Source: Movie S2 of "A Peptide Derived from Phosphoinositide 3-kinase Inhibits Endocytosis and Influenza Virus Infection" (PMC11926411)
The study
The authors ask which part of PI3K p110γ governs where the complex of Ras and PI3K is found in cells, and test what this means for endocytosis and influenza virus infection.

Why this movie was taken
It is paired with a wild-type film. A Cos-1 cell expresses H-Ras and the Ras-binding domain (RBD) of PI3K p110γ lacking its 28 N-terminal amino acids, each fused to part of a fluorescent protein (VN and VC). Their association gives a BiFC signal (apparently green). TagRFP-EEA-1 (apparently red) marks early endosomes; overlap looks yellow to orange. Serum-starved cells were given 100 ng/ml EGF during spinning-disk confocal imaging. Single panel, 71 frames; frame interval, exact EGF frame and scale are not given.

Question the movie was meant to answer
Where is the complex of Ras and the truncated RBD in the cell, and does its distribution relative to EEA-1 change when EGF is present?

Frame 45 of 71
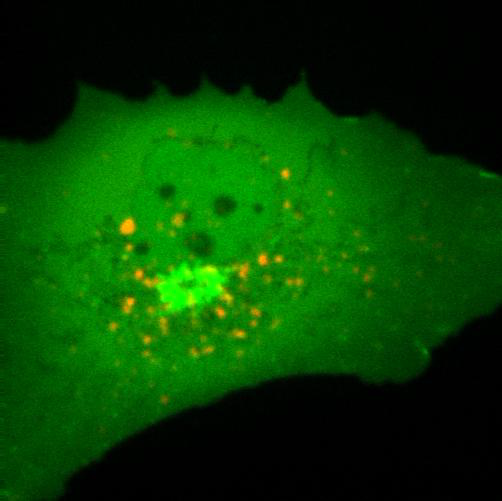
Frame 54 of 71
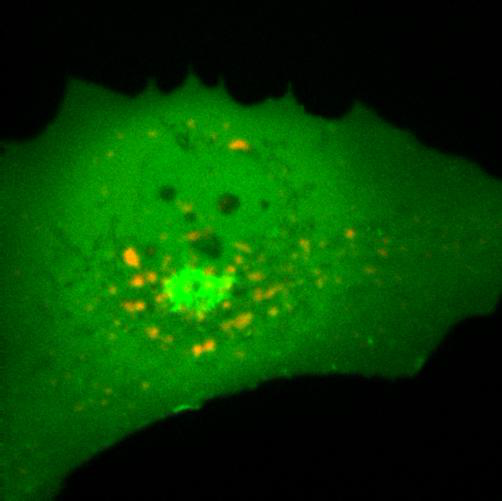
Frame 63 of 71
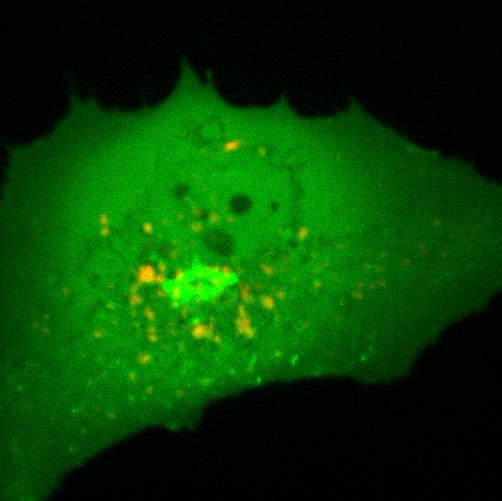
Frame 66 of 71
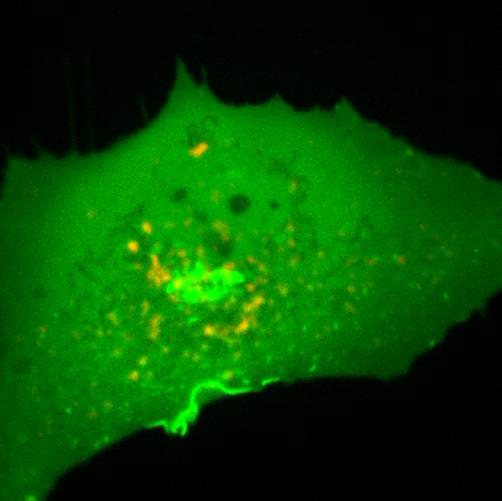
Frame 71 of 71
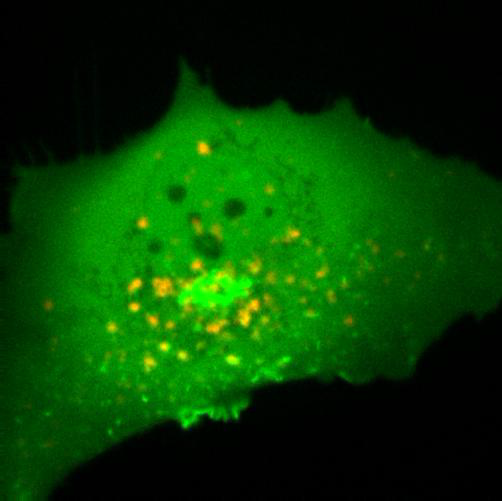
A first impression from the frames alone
Short rods, mesh and dots of complex without EEA-1 multiply beside the ruffle. Seen: a faint mesh lies inside the margin at frame 61, short rods at frame 63 and curved or linear pieces at frames 65-71, most without evident EEA-1; some dots also appear in the tail. Established: clathrin-independent carriers can be tubular and initially lack EEA-1. Inference: truncation may leave carrier formation intact but impair maturation to EEA-1-positive endosomes. Dorsal ruffle remnants or membrane wrinkles that are still surface-connected are strong alternatives.

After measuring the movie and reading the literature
Green Ras rods appear beside a late ruffle
In one cell carrying a shortened PI3K fragment, bright rods of Ras complex do multiply next to a ruffling edge about 50-60 minutes after EGF, but they sit almost at the cell margin and the one normal-protein cell shows similar rods even before EGF, so surface folds and ordinary vesicles explain them better than blocked endosome maturation.

First, what cannot be settled: no quencher, tracer, z-stack or second mutant cell exists here, so whether the rods are inside the cell and whether the truncation causes anything are untested. Everything is one mutant and one wild-type cell.

The specks are real. Dimming late frames and adding noise does not remove them, and they recur in the next frame above a shifted control. A threshold series corrects my first draft: bright EEA-1-negative rods rise from under 1 to 3.4 per frame in frames 67-71, and lie close to the ruffle (rank 0.78, CI 0.70-0.88, 33 rods). The first reader was right on these points. Dim objects behave differently: they rise from about frame 37, with no ruffle proximity. 'Most without EEA-1' is true of rods (29 of 49 bright, 87 of 115 overall) but about half of all objects carry EEA-1, against chance under 0.2.

The proposed cause fails. In the wild-type cell EEA-1-free rods are present before EGF. At equal contrast they are as common or commoner; at a noise-scaled threshold the mutant has more in frames 45-66, so quantity does not decide. The paper's Fig. S4C shows similar rods in wild-type-RBD cells. And green on peripheral EEA-1 spots grows late in the mutant, from 0.08 to 0.148, near the wild-type late value of 0.16, which is not what a maturation block predicts. In the reader's favour, the mutant lacks the large wild-type mid-time peak, as the paper reports on average.

The likeliest account is two things. The bright rods sit about 10 px from the margin, more tightly the brighter they are, and sheets of ruffle occupy this place at frames 67-68: folds or pieces of ruffle. The dim dots are ordinary Ras-bearing vesicles. Their number follows margin sharpness and lamella brightness frame by frame in frames 34-71 (rho 0.56 and 0.49), so cell shape or focus contributes. Against simple focus drift, EEA-1 spot sharpness is flat and the rise is regional, so a real EGF-driven increase stays possible.

Fig. 1C identifies the cell. The paper describes perinuclear accumulation and counts overlap only; the rods are shown, not discussed. Ras dots from Cos-cell ruffles are known for R-Ras. What is new is only a late, local burst in one cell.

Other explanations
1) First reader: carriers form but fail to mature to EEA-1-positive endosomes because of the truncation. About 5%. AGAINST: in the wild-type cell bright EEA-1-negative density is higher (3.1-5.2 against up to 2.6 per 10^4 px) and rods are present before EGF (0.29 against 0), later 0.8-1.5 against 0.95. In the mutant, green on peripheral EEA-1 spots rises late (0.07-0.08 up to frame 54; then 0.119, 0.135, 0.148), to the wild-type late value of 0.16. FOR: the mutant is lower than wild type at mid-times (0.07-0.08 against 0.27-0.34), matching the paper's low mean colocalisation; that shows retention or timing, not a block between carrier and endosome.
2) True late rise of internal vesicles or recycling tubules, unrelated to the truncation. About 20%. FOR: regional rise, recurrence, flat red sharpness. AGAINST: geometry correlation; no tracer or z-stack.
3) All surface folds. About 10%. AGAINST: round dots in the tail, and half of objects overlapping EEA-1.
4) Gain or noise: rejected by a check. Sequential-channel motion may misclassify some EEA-1-free objects; untested.

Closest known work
Nearest: PMC11926411 (source, opened): its own wild-type film and Fig. S4C already show EEA-1-free curved rods of Ras-PI3K complex; left as new is only their late burst at a ruffle in one truncated-RBD cell.
PMC2830936 (opened): GFP-R-Ras in Cos-7 ruffles, endocytosed from them, with numerous small dots; its background cites H-Ras in Rab5/Rab11 endosomes. Differs: R-Ras, no PI3K fragment.
PMC3024431 (opened): Ras-PI3K binding in clathrin-independent uptake and maturation; no EEA-1-free rods in passages read.
PMC2645234 (opened): A-RAF fragment on ARF6 tubular recycling endosomes; different effector and cell.
PMC8203412 (opened): ruffle cups become Rab10 tubules lacking Rab5, Rab7, Rab11; macrophages.
PMC2726289 (opened): GRAF1 tubular/punctate clathrin-independent carriers; shows such carriers exist.
PMC8325962 (search abstract only): recycling tubules on macropinosomes.

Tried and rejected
My own first claims of no late rod increase and no ruffle proximity: reversed for bright objects by a threshold series. Gain/noise: rejected. Raw ruffle-count correlation 0.75: shared trend, 0.02 after differencing. Simple endosome defocus: not supported by flat red sharpness. Mutant specificity: rejected in the one wild-type cell. Nucleolus contrast from frame 64 is invalid, the crop apparently includes background. A check printed nothing and was replaced. Positive control: the detector finds wild-type rods, dots and rings, EEA-1-positive and negative. Cross-film counts are qualified: noise differs (0.03 against 0.05-0.06), and at the noise-scaled threshold the mutant exceeds wild type in frames 45-66 (4.2-4.7 against 2.3-3.7) and in rods at 45-66 (1.3-1.7 against 0.5-0.9); only at equal contrast (0.20) does wild type exceed. Not run, no data: surface quencher, tracer, z-stack, other markers, a second mutant cell.

